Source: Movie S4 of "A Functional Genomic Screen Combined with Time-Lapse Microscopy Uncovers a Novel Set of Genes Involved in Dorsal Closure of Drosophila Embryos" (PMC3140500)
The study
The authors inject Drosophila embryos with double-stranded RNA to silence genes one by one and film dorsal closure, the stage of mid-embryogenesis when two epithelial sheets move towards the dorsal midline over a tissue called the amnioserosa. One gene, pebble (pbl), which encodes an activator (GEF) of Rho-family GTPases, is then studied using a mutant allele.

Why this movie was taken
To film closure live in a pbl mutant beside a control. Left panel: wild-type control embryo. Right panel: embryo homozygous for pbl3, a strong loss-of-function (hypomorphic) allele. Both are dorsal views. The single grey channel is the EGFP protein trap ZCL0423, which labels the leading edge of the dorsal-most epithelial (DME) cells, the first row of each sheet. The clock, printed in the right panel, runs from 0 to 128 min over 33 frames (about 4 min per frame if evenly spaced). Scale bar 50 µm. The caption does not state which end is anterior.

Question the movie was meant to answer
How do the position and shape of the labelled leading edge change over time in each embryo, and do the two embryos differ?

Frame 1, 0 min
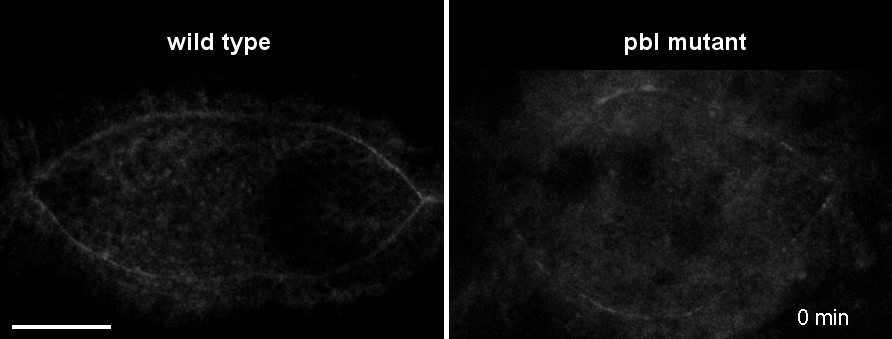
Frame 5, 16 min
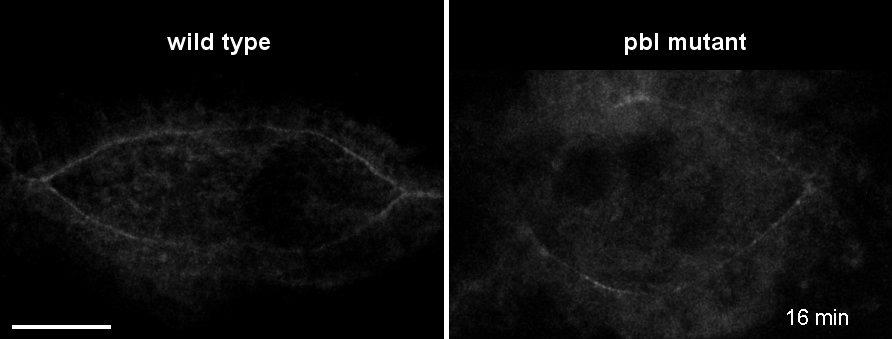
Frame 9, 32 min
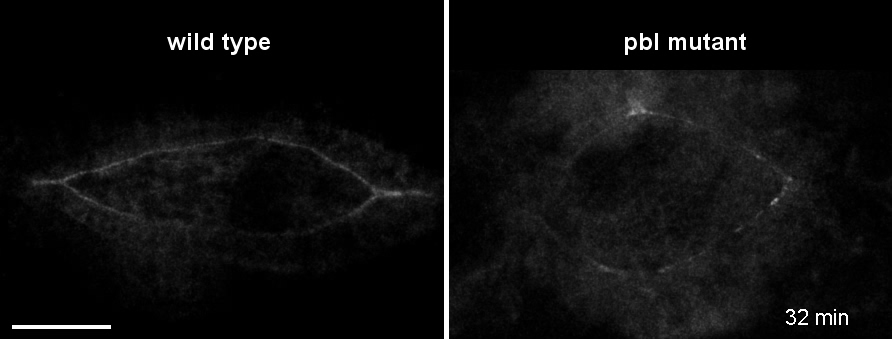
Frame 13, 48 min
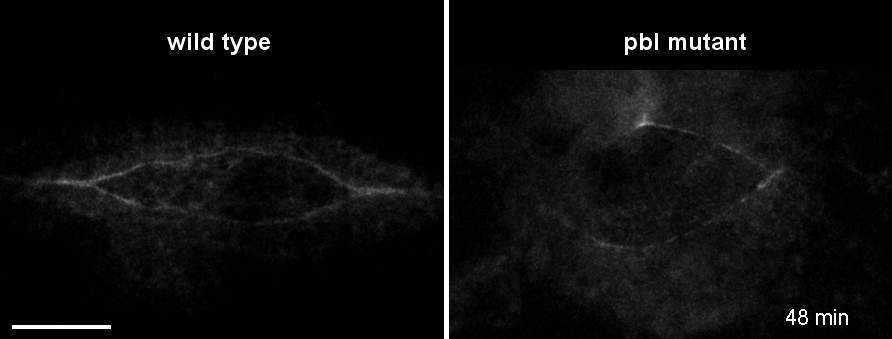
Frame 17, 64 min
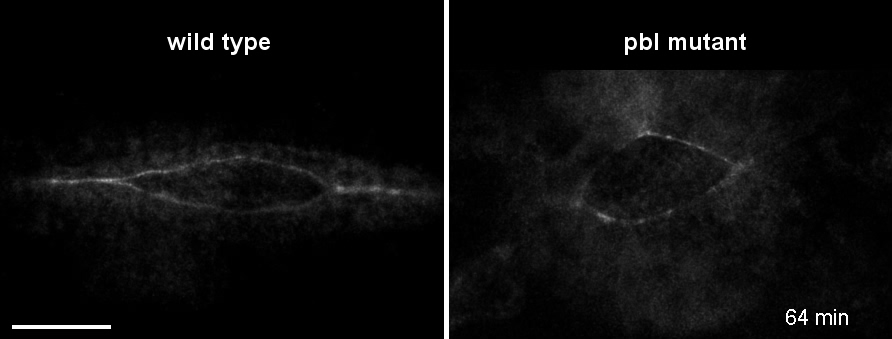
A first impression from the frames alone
The notch keeps its position along the body axis and sets where the hole finally closes. The bright arc that becomes the notch stays within roughly 10 µm along the long axis for the whole movie, while it moves tens of micrometres toward the midline. The distinct canthus travels toward it by about 100 µm, and the fainter other end by roughly half as much. The last point of closure lies at the notch's axial position, off-centre for the starting opening. The notes judged that the notch is not a fixed anchor across the opening, but it may still be an axial fixed point toward which the edges converge. It could be a tethered segment or groove, or simply the place where opposing axial pulls balance.

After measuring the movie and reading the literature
A dent marks the closing place; cause untested
In one pebble-mutant fly embryo a dent in the edge of a closing hole stays near the place along the body where the hole finally shuts, but a normal embryo shows a similar alignment without a dent, and nothing here tests whether the dent decides where closure ends.

What is untested comes first. No movie tests whether the dent causes closure to end where it does. Only two pbl-loss embryos with a dent could be followed to closure; in one the closing point is too dim to place. Prediction of the closing point is therefore seen in 1 of 2.

What is seen: in the pbl3 embryo the dent's bright spot has an axial SD of 2.5 µm and a range of 8.7 µm while moving 38 µm toward the midline. The right end travels about 93 µm and the left about 56 µm. The hole vanishes at x about 632-637 px, against the dent's 638, about 21 µm from the starting midpoint. The observation holds.

"Sets" does not follow. In the one normal embryo traced, with no dent, the top of the upper edge averages 4.1 µm from the closing position; the mutant's, measured the same way, averages 8.6 µm. A dent is not needed for such alignment. That control is imperfect: the normal apex starts about 25 µm off in frame 1, is a shape extremum and not a marked piece of tissue, and the lower edges show no comparable stillness (ranges 48 and 52 µm).

I would expect a hole with unequally moving ends to have one still axial position, where a dent would stay by geometry. Whole-movie end speeds agree (636 px), but partly by construction. Shorter windows give 613 to 665 in the mutant and 193 to 236 in the normal embryo. The mutant's right/left ratio is 2.1 in frames 1-6, 1.0 in frames 1-14 and 2.5 in frames 15-26. End asymmetry before the dent is thus not established, and the strongest asymmetry follows it. Tissue flow does not show a still point at the dent.

In the RNAi embryo (Movie S3) the mid-edge dent drifts slowly left (plume peak x 227 to 216 by frame 76), while puckers nearer the ends move inward, judged by eye. The last opening lies somewhere in x 180-245; the bright right-hand edges join last at about x 235-250, to the right of the dent.

The source paper reports hair rows meeting at one point and cells stretched toward the closing region (Figs 6, 11); Fig 4 plots only width and height. The nearest other paper opened, PMC6027880, describes sheets moving to a central point with puckering after loss of a region including ena. What remains new is one measured position match.

My reading, about 60%: a pucker near the still zone, marking it without needing to set it. A weak biasing role or coincidence is not excluded. Many pbl embryos with segment markers, or laser cuts beside the dent, would decide.

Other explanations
(a) The notch is a tethered segment or groove that sets the closing point. For: low axial spread; stronger end asymmetry after it forms. Against: alignment without a notch in 1 WT; plume behind it shifts; in RNAi the top notch drifts (plume peak x 227 to 216 by frame 76, 206 by frame 96). About 10%.
(b) The notch bunches the edge and biases closure without anchoring it. Untested, not excluded. About 15%.
(c) Failed head involution sets unequal end speeds. Compatible with the best reading; this mutant's orientation is not stated, so untested.
(d) Coincidence in one embryo. About 12%; two embryos cannot exclude it.
(e) Imaging drift or focus. Against: smooth tracks. About 3%.

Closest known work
Nearest, opened in passages: PMC6027880. Df(2R)62, which removes ena: zipping slowed or inhibited, sheets move "toward a central point at the dorsal midline", epidermis puckered. Df(2R)61: bunched DME cells, oddly shaped opening, severe scarring. thr loss: large cells from failed cytokinesis, slight scarring, proposed segment mismatch. Same: central-point convergence and bunching. Different: genes, and no pucker tracked against the closing point in the passages read.
PMC3140500 (source, opened): convergence to one point in pbl embryos.
PMC5344535 (opened, word search): nothing relevant found.
PMC7665897, PMC5339884: abstracts only.
Left as new: the measured axial stillness of one notch and its match to the closing x, in one embryo.

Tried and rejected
Early prediction from end speeds: unstable, 613-665 px mutant, 193-248 WT; an earlier draft leaned on the whole-movie fit and on asymmetry preceding the notch, and both are withdrawn as proof. PIV: no null at the notch. Patch tracking gave inward motion on both sides (x 720 to 689 and 560 to 569 above; 760 to 749 and 560 to 572 below), in part conflicting with PIV; patches near the frame edge failed. The contour is wrong at the dim left early on. RNAi pucker positions are by eye and S3 scale was not measured. S8 shows radial convergence, but no notch could be followed to closure. The S3 Kr embryo closes as a long seam. Searches found no study relating a notch to the closing point; they match titles and abstracts only.

